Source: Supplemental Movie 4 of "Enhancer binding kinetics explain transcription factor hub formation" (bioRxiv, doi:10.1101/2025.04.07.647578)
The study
The authors use lattice light-sheet imaging of live blastoderm embryos to measure local accumulations ("hubs") of the transcription factor Dorsal and their relation to transcribing reporter genes with different enhancers.

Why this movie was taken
It compares Dorsal target reporters with a non-target control in nuclear cycle 13 (nc13). Four panels each show a 3D rendering of one nucleus: sog (top left, lateral), hb(l) (top right, lateral), sna (bottom left, ventral), hb(v) (bottom right, ventral). sna and sog are Dorsal targets; hb (hunchback) has no Dorsal sites. Gray is endogenously tagged Dorsal-mNeonGreen. The coloured circle marks the tracked MS2/MCP reporter site; MCP-mCherry itself is not shown, and tracked positions may be interpolated or extrapolated when no spot is visible. Cytoplasm is set to zero; contrast is adjusted separately for ventral and lateral nuclei, so brightness is not comparable between them. Stacks about 10 s apart; printed clocks run from about 0 to 11.23 min. Scale bars 2 µm.

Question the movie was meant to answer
How does Dorsal signal at the circled site behave over nc13 at each reporter?

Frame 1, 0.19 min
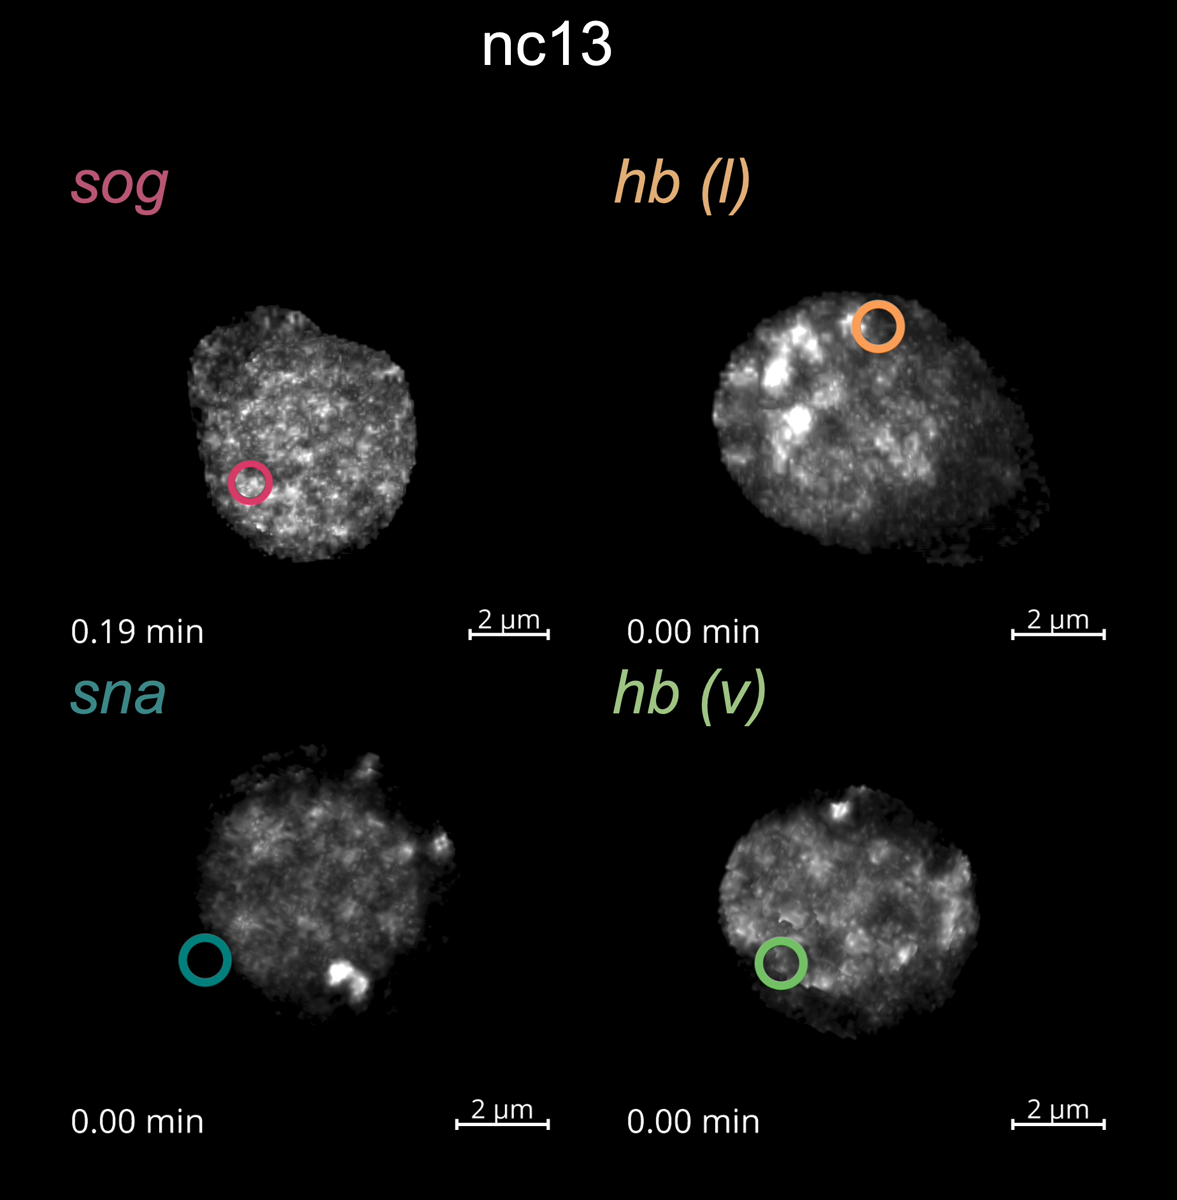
Dorsal, the NF-κB-family factor that patterns the fly's back-to-belly axis, enters blastoderm nuclei where Toll signalling releases it from Cactus. Nuclear Dorsal is highest ventrally, where it helps activate *sna*, while the lower lateral levels suffice for *sog*. *hb* answers mainly to Bicoid, so this reporter, lacking Dorsal sites, tests how much Dorsal a locus meets by chance. Nascent MS2 RNA, bound by MCP, gives each reporter's position. The experiment asks whether Dorsal gathers at target loci more than at *hb* as nuclei rebuild their Dorsal pool after mitosis and pass through a short interphase.

At the start of the nc13 record, Dorsal is already in all four nuclei and unevenly spread, with fine granules in the *sog* nucleus and coarser patches in the others. The strongest accumulations, at the *sna* nucleus's edge and within the *hb(l)* nucleus, lie away from the circles; they may be aggregates or Dorsal at other sites. The *sog* circle covers moderately Dorsal-rich granules resembling their surroundings, whereas both *hb* circles sit on dim regions. The *sna* circle falls outside the visible nucleus, probably an extrapolated position, so its emptiness says nothing about Dorsal binding. No target-specific hub can be claimed yet.

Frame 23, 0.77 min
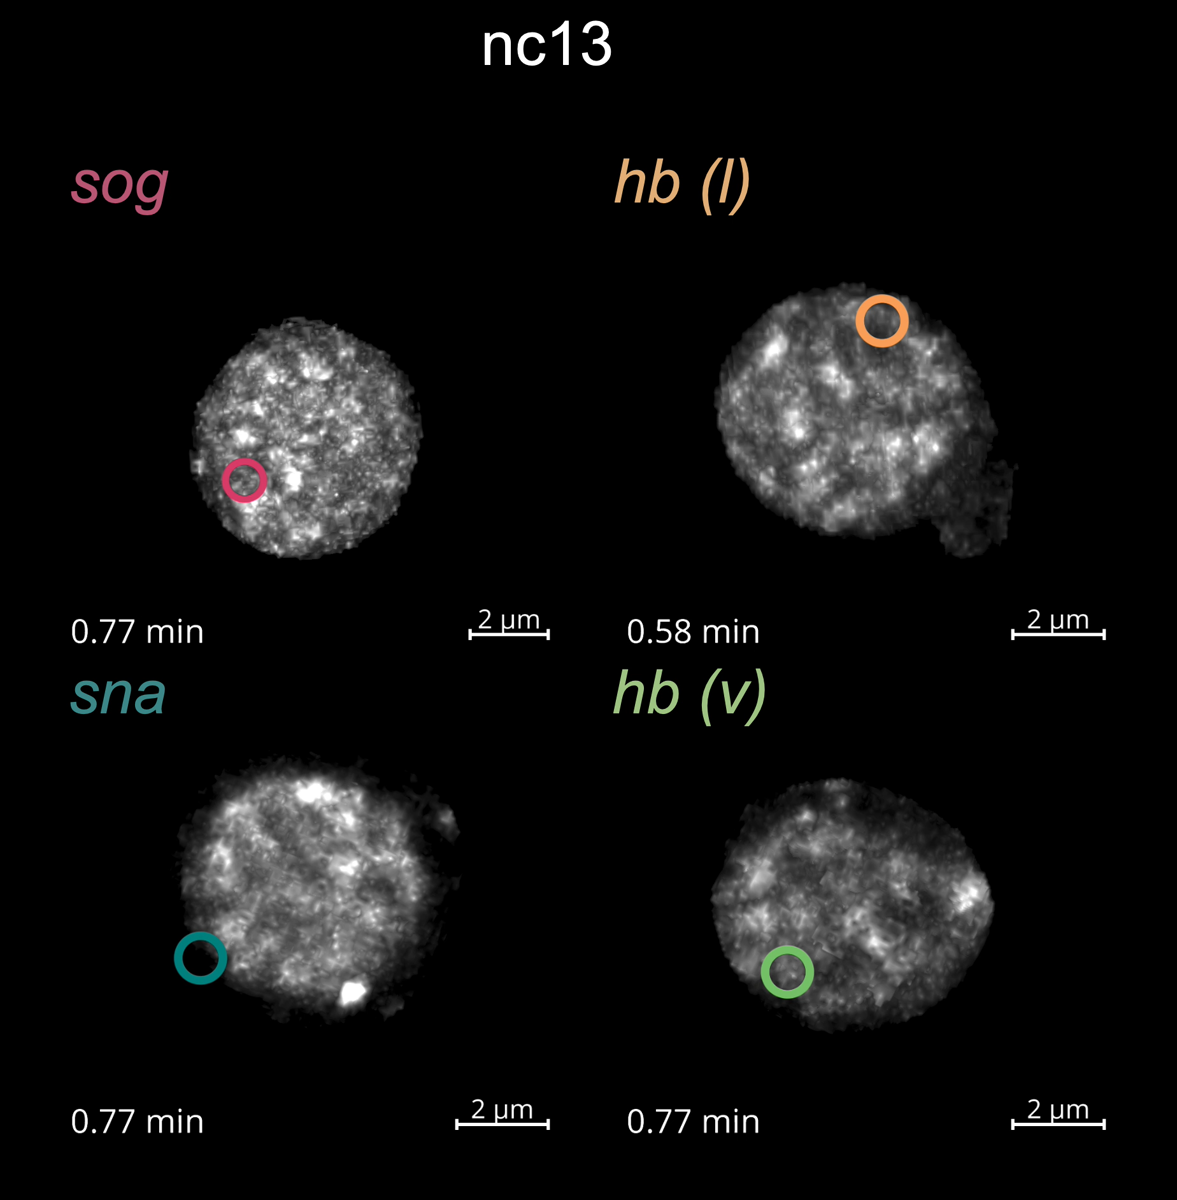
The *sna* nucleus is probably still importing Dorsal after mitosis. Its interior brightens over successive stacks and looks slightly fuller by 0.77 min, as expected if Toll keeps freeing Dorsal from Cactus while the newly formed nucleus expands. The *hb(v)* nucleus, also ventral, shows no clear rise, so this may reflect a difference in nuclear age or embryo rather than a shared ventral pace.

Within all four nuclei, Dorsal patches mostly rearrange from one stack to the next, consistent with brief binding and with chromatin moving as it decondenses. The compact accumulation at the *sna* nucleus's edge is the exception: it persists throughout, so it is probably a stable aggregate, away from the reporter.

At the loci, a Dorsal granule meets the *sog* circle around 0.58 min but is gone by 0.77 min, no more than the turnover elsewhere. The *hb(l)* and *hb(v)* sites stay dim to moderate, and the *sna* circle remains at or beyond the nuclear edge, still uninformative.

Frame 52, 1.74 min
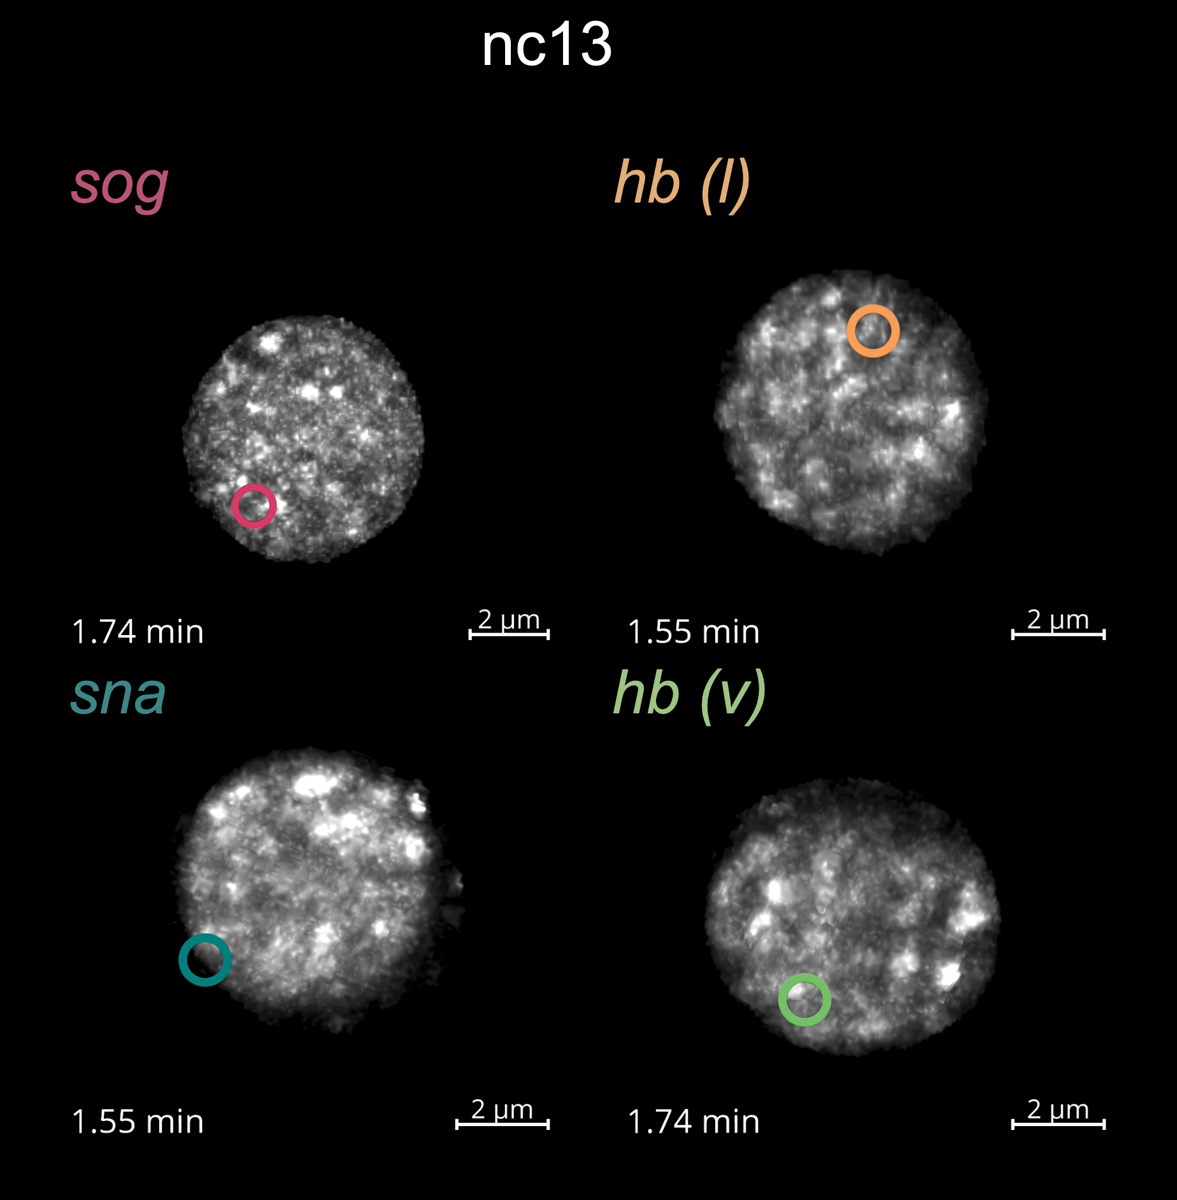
The nuclei are still swelling early in interphase, as import and chromatin decondensation continue: the *hb(v)* nucleus fills out most clearly and the *sog* nucleus grows slightly. Dorsal remains unevenly distributed inside them, and most patches re-form in new places between stacks, so binding and local crowding mostly look transient. The compact accumulation at the *sna* nucleus's edge is gone by 1.16 min; my earlier reading of it as a stable aggregate was too strong, although it may simply have left the segmented volume. A dense patch on the far side of the same nucleus does hold its place from 0.77 to 1.55 min, so Dorsal-rich domains, probably on particular stretches of chromatin, can outlast single stacks.

The control shows why one encounter is weak evidence. At 1.74 min a bright Dorsal patch lies within the *hb(v)* circle, yet this reporter has no Dorsal sites and its circle was only moderate in the stack before, so chance overlap in a Dorsal-rich ventral nucleus is the likeliest reading. A granule also touches the *sog* site near 0.97 min without staying, and by 1.74 min granules flank the circle. The *sna* circle still straddles the dim nuclear edge.

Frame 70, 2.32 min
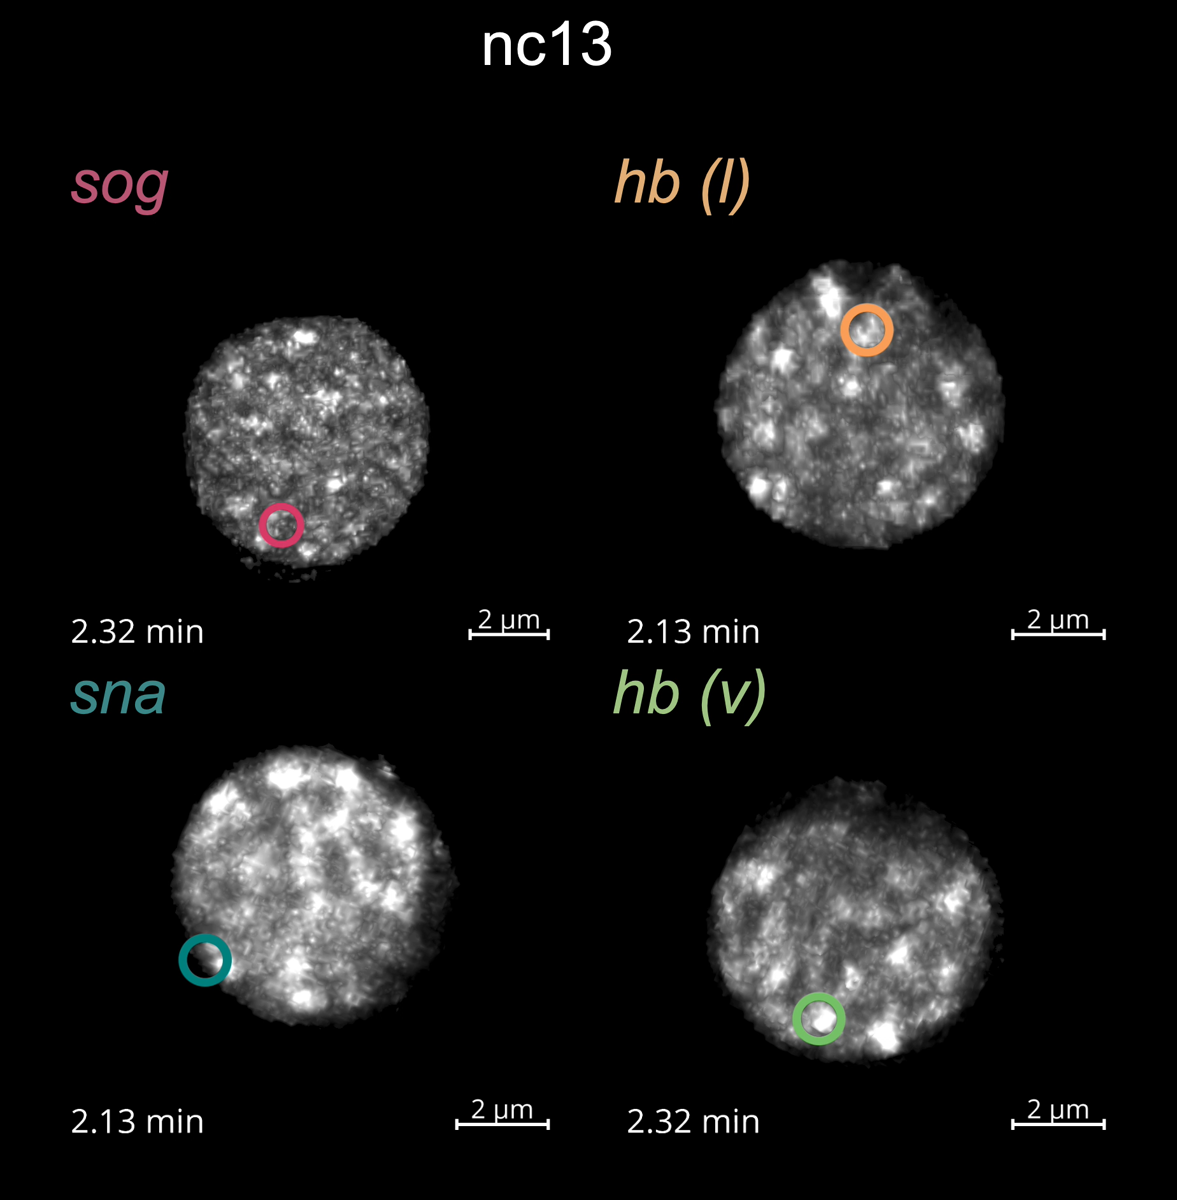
Dorsal keeps redistributing within the nuclei, and the clearest local accumulations this time are at the non-target sites. In the *hb(v)* nucleus, signal in the circle stays at about 1.6 to 1.8 times that of nucleoplasm equally far from the rim through three successive stacks and is a bright, compact patch by 2.32 min. The *hb(l)* site also gains Dorsal, about 1.5-fold, at 1.94 and 2.13 min. My earlier picture of a single chance overlap at *hb(v)* was therefore too simple. Without Dorsal sites in the reporter, the signal probably comes from Dorsal-bound chromatin nearby or a generally accessible neighbourhood, though an inexact tracked position could also explain it.

The targets show no comparable gain. Granules pass around the *sog* site, but its centre is fairly dim at 2.32 min. The *sna* circle catches only Dorsal at the nuclear rim.

The *hb(l)* nucleus swells slightly and its Dorsal resolves into more discrete foci. A bright accumulation appears at the *sna* nucleus's edge at 1.55 and 1.94 min but not at 1.74 min. It lies on a different side from the accumulation seen before 1 min, so it is not that one returning; it probably sits at or just outside the segmented boundary.

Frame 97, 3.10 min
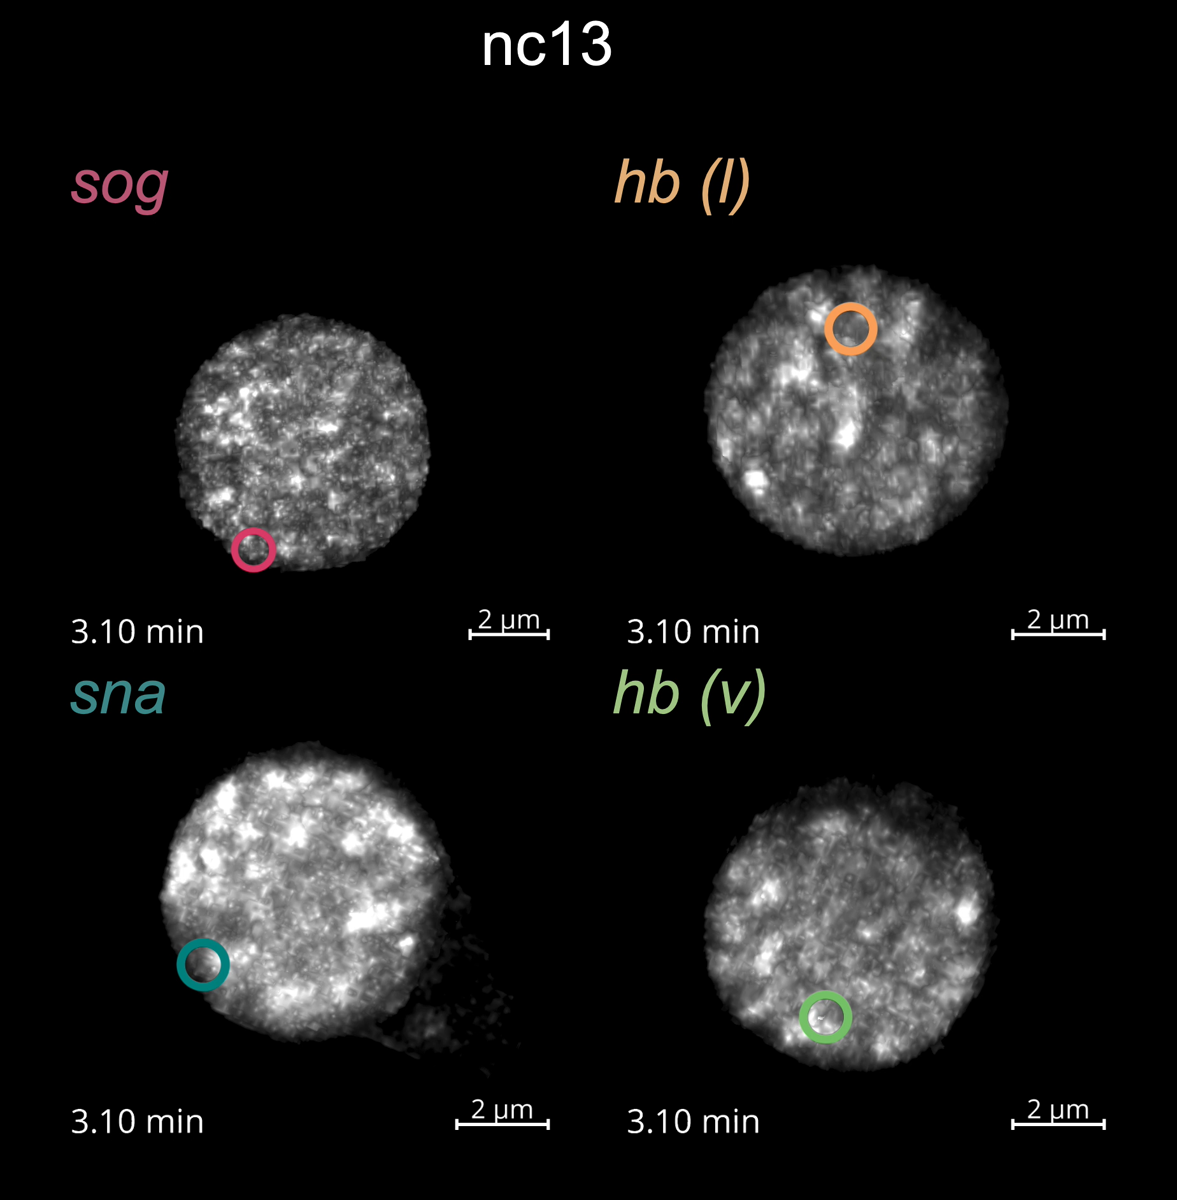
Dorsal leaves one control site but returns to the other. The *hb(l)* site is dim by 2.52 min and gains no clear accumulation through 3.10 min, although Dorsal-rich patches remain beside it. At *hb(v)* the compact patch loosens from 2.52 min and falls close to the local level at 2.71 min, but granules bring the site back to about 1.4 times nearby nucleoplasm at 2.90 and 3.10 min. With one dip, Dorsal has been enriched at this non-target for about 80 s, so recurrence over that time does not by itself mark a Dorsal-binding enhancer. Dense Dorsal on neighbouring chromatin is the likeliest source, although the rendering flattens nuclear depth and a patch above or below the locus would look the same.

Neither target shows a clear hub. The *sog* position shifts to the nuclear periphery, probably through chromatin motion or tracking adjustment, and meets only modest granules. The *sna* circle now lies mostly within the nucleus, whose margin has expanded around it. From 2.71 min it contains Dorsal on its inward side, making the site more informative, but this signal grades into the surrounding nucleoplasm.

The *sna* and *hb(l)* nuclei swell slightly, consistent with continuing import. The faint skirt beside the *sna* nucleus at 3.10 min is probably imperfect segmentation, not Dorsal export.

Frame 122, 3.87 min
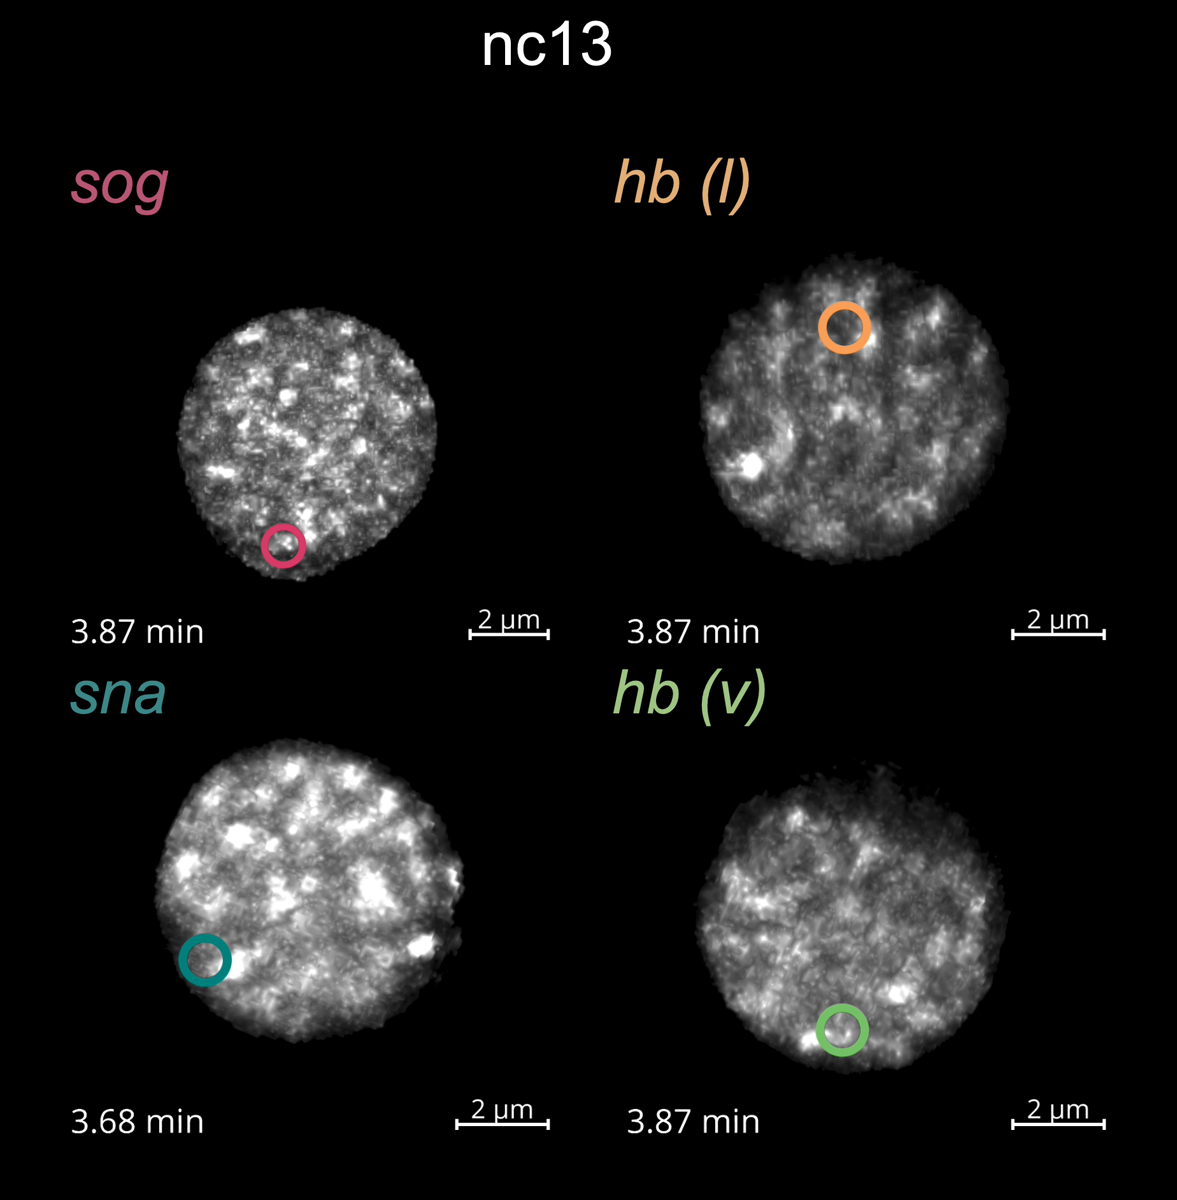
Dorsal now reaches both target sites, but neither yet holds a clear hub. At *sna*, bright Dorsal occupies the inward part of the circle at 3.29 and 3.48 min. By 3.68 min the site is dimmer and the dense patch lies just beside it, so Dorsal may have dispersed or the locus may have moved relative to it. At *sog*, the site is dim at 3.29 and 3.48 min, then gains a granule at its edge and a small bright cluster inside by 3.87 min. That could be Dorsal binding the enhancer, but similar granules occur throughout the nucleus, and only persistence would separate the two.

The controls differ from each other. The *hb(l)* site stays dim inside with a dense patch alongside. The *hb(v)* site sits slightly above its local level, then reaches about 1.4 times it at 3.87 min, more enriched than either target. A Dorsal-rich ventral nucleus therefore still exposes a locus without Dorsal sites to dense Dorsal, and the targets do not yet exceed that.

All four nuclei enlarge modestly, and Dorsal in the *sna* nucleus resolves into more discrete foci, probably as chromatin reorganises. The skirt beside this nucleus vanishes by 3.29 min, supporting a segmentation error.

